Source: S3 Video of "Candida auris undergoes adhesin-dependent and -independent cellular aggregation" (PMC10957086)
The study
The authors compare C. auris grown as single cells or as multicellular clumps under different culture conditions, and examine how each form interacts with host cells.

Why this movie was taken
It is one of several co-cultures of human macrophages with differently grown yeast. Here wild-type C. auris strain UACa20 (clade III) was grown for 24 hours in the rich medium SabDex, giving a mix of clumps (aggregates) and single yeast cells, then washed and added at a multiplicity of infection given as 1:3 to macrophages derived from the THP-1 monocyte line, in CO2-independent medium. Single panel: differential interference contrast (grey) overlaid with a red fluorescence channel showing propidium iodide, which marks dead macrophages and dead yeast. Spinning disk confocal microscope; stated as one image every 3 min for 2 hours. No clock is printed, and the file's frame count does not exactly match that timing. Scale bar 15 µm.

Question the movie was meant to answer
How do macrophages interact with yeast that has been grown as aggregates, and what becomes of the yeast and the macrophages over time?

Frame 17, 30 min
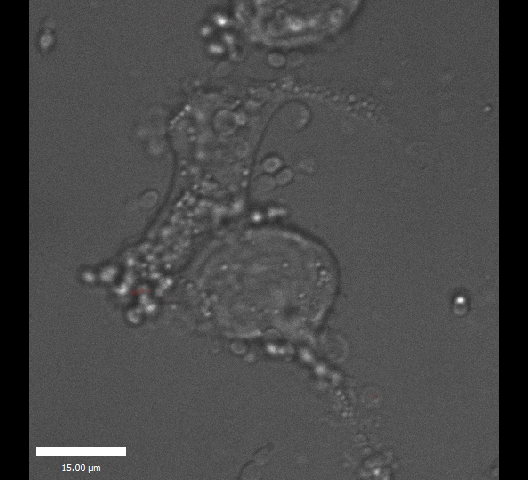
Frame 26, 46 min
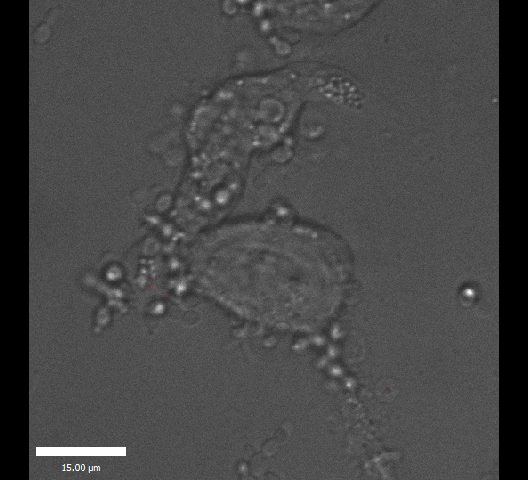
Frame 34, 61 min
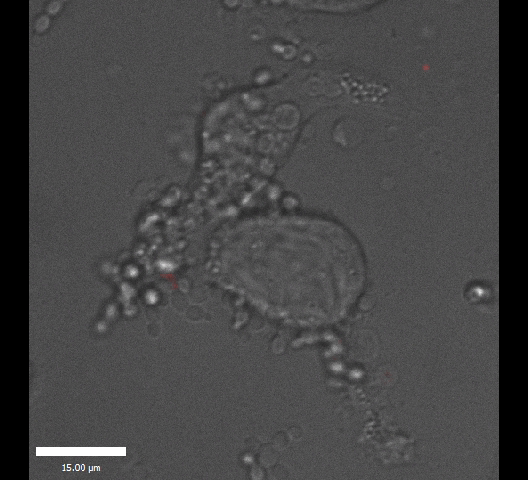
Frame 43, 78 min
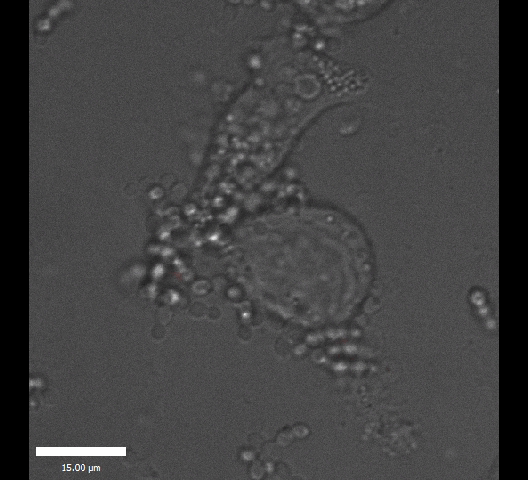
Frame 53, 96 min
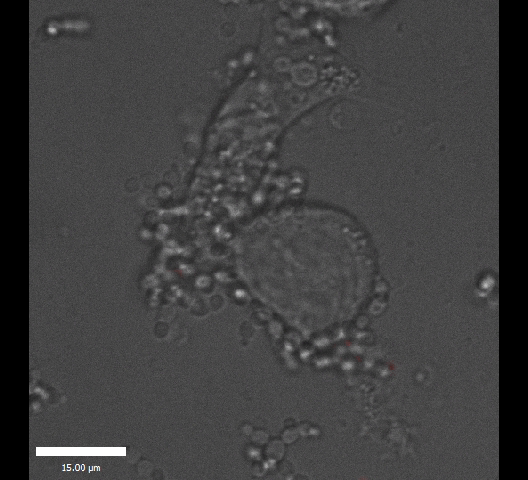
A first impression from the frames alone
Yeast in the assay medium become new multicellular chains by keeping their daughters, so clump state is not fixed at inoculation. Seen: a bare end cell gains a bud at about 26 min that reaches full size while still attached. The free group reaches about ten linked, branched cells by 96 min. An isolated cell with a faint partner becomes a chain of three or four bodies by 78 min, and a free pair becomes a straight chain by about 65 min. None touches a macrophage. Established: in C. auris, clumps can form by surface adhesion between cells or by failed separation after budding. Inference: yeast added as clumps from rich medium also enlarge here by retained daughters, possibly a second mode favoured by the co-culture medium or temperature. Single-cell inocula in such assays could then become multicellular within about an hour, leaving a short window in which the growth forms truly differ.

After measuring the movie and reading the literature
Free yeast keep growing as attached buds
In this movie, 2 of 3 yeast units lying free of macrophages grew by budding with the new cells still attached, and yeast grown beforehand as single cells did the same in two other movies; whether release is truly delayed was not tested.

The deciding tests come first: no movie shows the yeast without macrophages, with a septum dye, after shaking or protease, or with an adhesin mutant. The cause of attachment is therefore untested. One control does exist, yeast grown in RPMI, and it speaks against a special mode of rich-medium aggregates.

What is seen is modest. Of three free units named by the first reader, two grow by budding. A two-cell body appears near the upper left corner at frame 14, buds from frames 17-18, and is three to four bodies by frames 33-47, with no cell seen arriving. The group at the bottom edge grows an end bud from frames 13-14, and this bud later bears buds while attached. The third unit already has a partner in frame 1, and its later line is partly tilt. The bottom group also moves into view, so its rise to ten is not all growth.

The clock cannot carry the claim of "within about an hour". A quarter of the frames are duplicates, and Fig 9A is labelled to 280 min.

Other movies show the same growth. In S2, RPMI-grown yeast become a chain of four that tumbles as one body; its upper bud reaches 2.6 µm beside a 3.0 µm neighbour. In S1 a lone cell's bud reaches 2.3 µm, still smaller than its mother, before a macrophage arrives. One S4 cluster extends arms. S5 could not be tested.

A bud is attached until it divides, so growth alone does not show failed release. Only one unit, the S3 bottom group, clearly passes a further round; S2 suggests it. Some evidence goes the other way: a body lies apart as a macrophage takes the S1 group, an S4 arm looks detached, and the paper's Fig 3 argues that SabDex aggregates separate fully. The leading reading is ordinary budding in a still dish, with daughters unfinished or cut but not moved apart.

The nearest paper opened, PMC10407437, followed aggregating strains with a septum dye and found normal septum dissolution with daughters staying close. PMC4990711 reports reduced daughter release and aggregates from individual cells in larvae. The source paper notes fungal growth beside macrophages, and Fig 9A shows the bottom group enlarging. What is left is a caution: in these movies free yeast, including RPMI-grown controls, do not keep the size they were added with.

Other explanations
A. COLLISION OF FREE CELLS. For: SabDex aggregates re-form at once on return from water to PBS, and yeast here were washed in water before use; the S3 pair appears already formed. Against: tracked buds start small and enlarge in place. About 5% for tracked buds; plausible for the starting clumps.

B. ORDINARY BUDDING IN A STILL DISH, daughters not yet divided or cut but not moved apart. For: seen after RPMI growth, which gives single cells; septum-dye work saw normal septum dissolution with daughters staying close. At S1 frame 78 a bright body lies apart while a macrophage takes the group, which may mean it was pulled off, so the bond may be weak; identity not certain. Against: S2 tumbles as one body; the S3 bottom group passes one round. About 65%, the leading cause.

C. SEPARATION DELAY CAUSED BY CO-CULTURE MEDIUM, TEMPERATURE OR MACROPHAGES. For: seen after more than one kind of pre-growth. Against or missing: no control without macrophages or in another medium. About 12%.

D. ENTRY INTO FIELD OR FOCUS. Explains much of the rise to ten and the isolated unit, not the pair or S2.

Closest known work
NEAREST, opened: PMC10407437. Single cells of aggregating and weakly aggregating C. auris were followed for 8 h in microfluidics with a chitin dye; septa dissolved normally and daughters stayed close to mothers. Same: live budding with daughters lingering, whatever the strain type. Differs: rich YPD, no macrophages, and it argues against a separation defect.

PMC4990711 (opened in part): some isolates show reduced daughter release, and aggregates form in larvae injected with individual cells. Differs: isolates resist vortexing; no lineage movie.

PMC10944540 (opened in part): aggregative mutants retain daughters and arise in mice; heritable mutations.

PMC10035925 (abstract only): ALS4-linked aggregates dispersed by protease.

PMC10957086 (source, opened): describes the two aggregation types.

LEFT AS NEW: only that free units in these uptake movies, including the RPMI-grown ones, enlarge with attached buds during the recording.

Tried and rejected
Rejected: the isolated cell as a single cell becoming a chain (partner from frame 1); the rise to ten as pure growth; "within about an hour"; a second mode special to rich-medium aggregates. Gradient outlines failed on the S3 pair and S2. Dark-threshold outlines merged touching cells in S2 frames 18-33 in part, so only resolved frames are quoted, and they also pick up noise spots of about 1 µm, so the smallest buds are not sized. In S1 the right-hand pair gains a small body between two cells from frames 55-61, but a bright body appears abruptly there, so it is not counted. In S4 one arm looks detached at frames 74-92, and small free units are present late; release or focus could not be told apart. Fig 9A was matched by eye only.

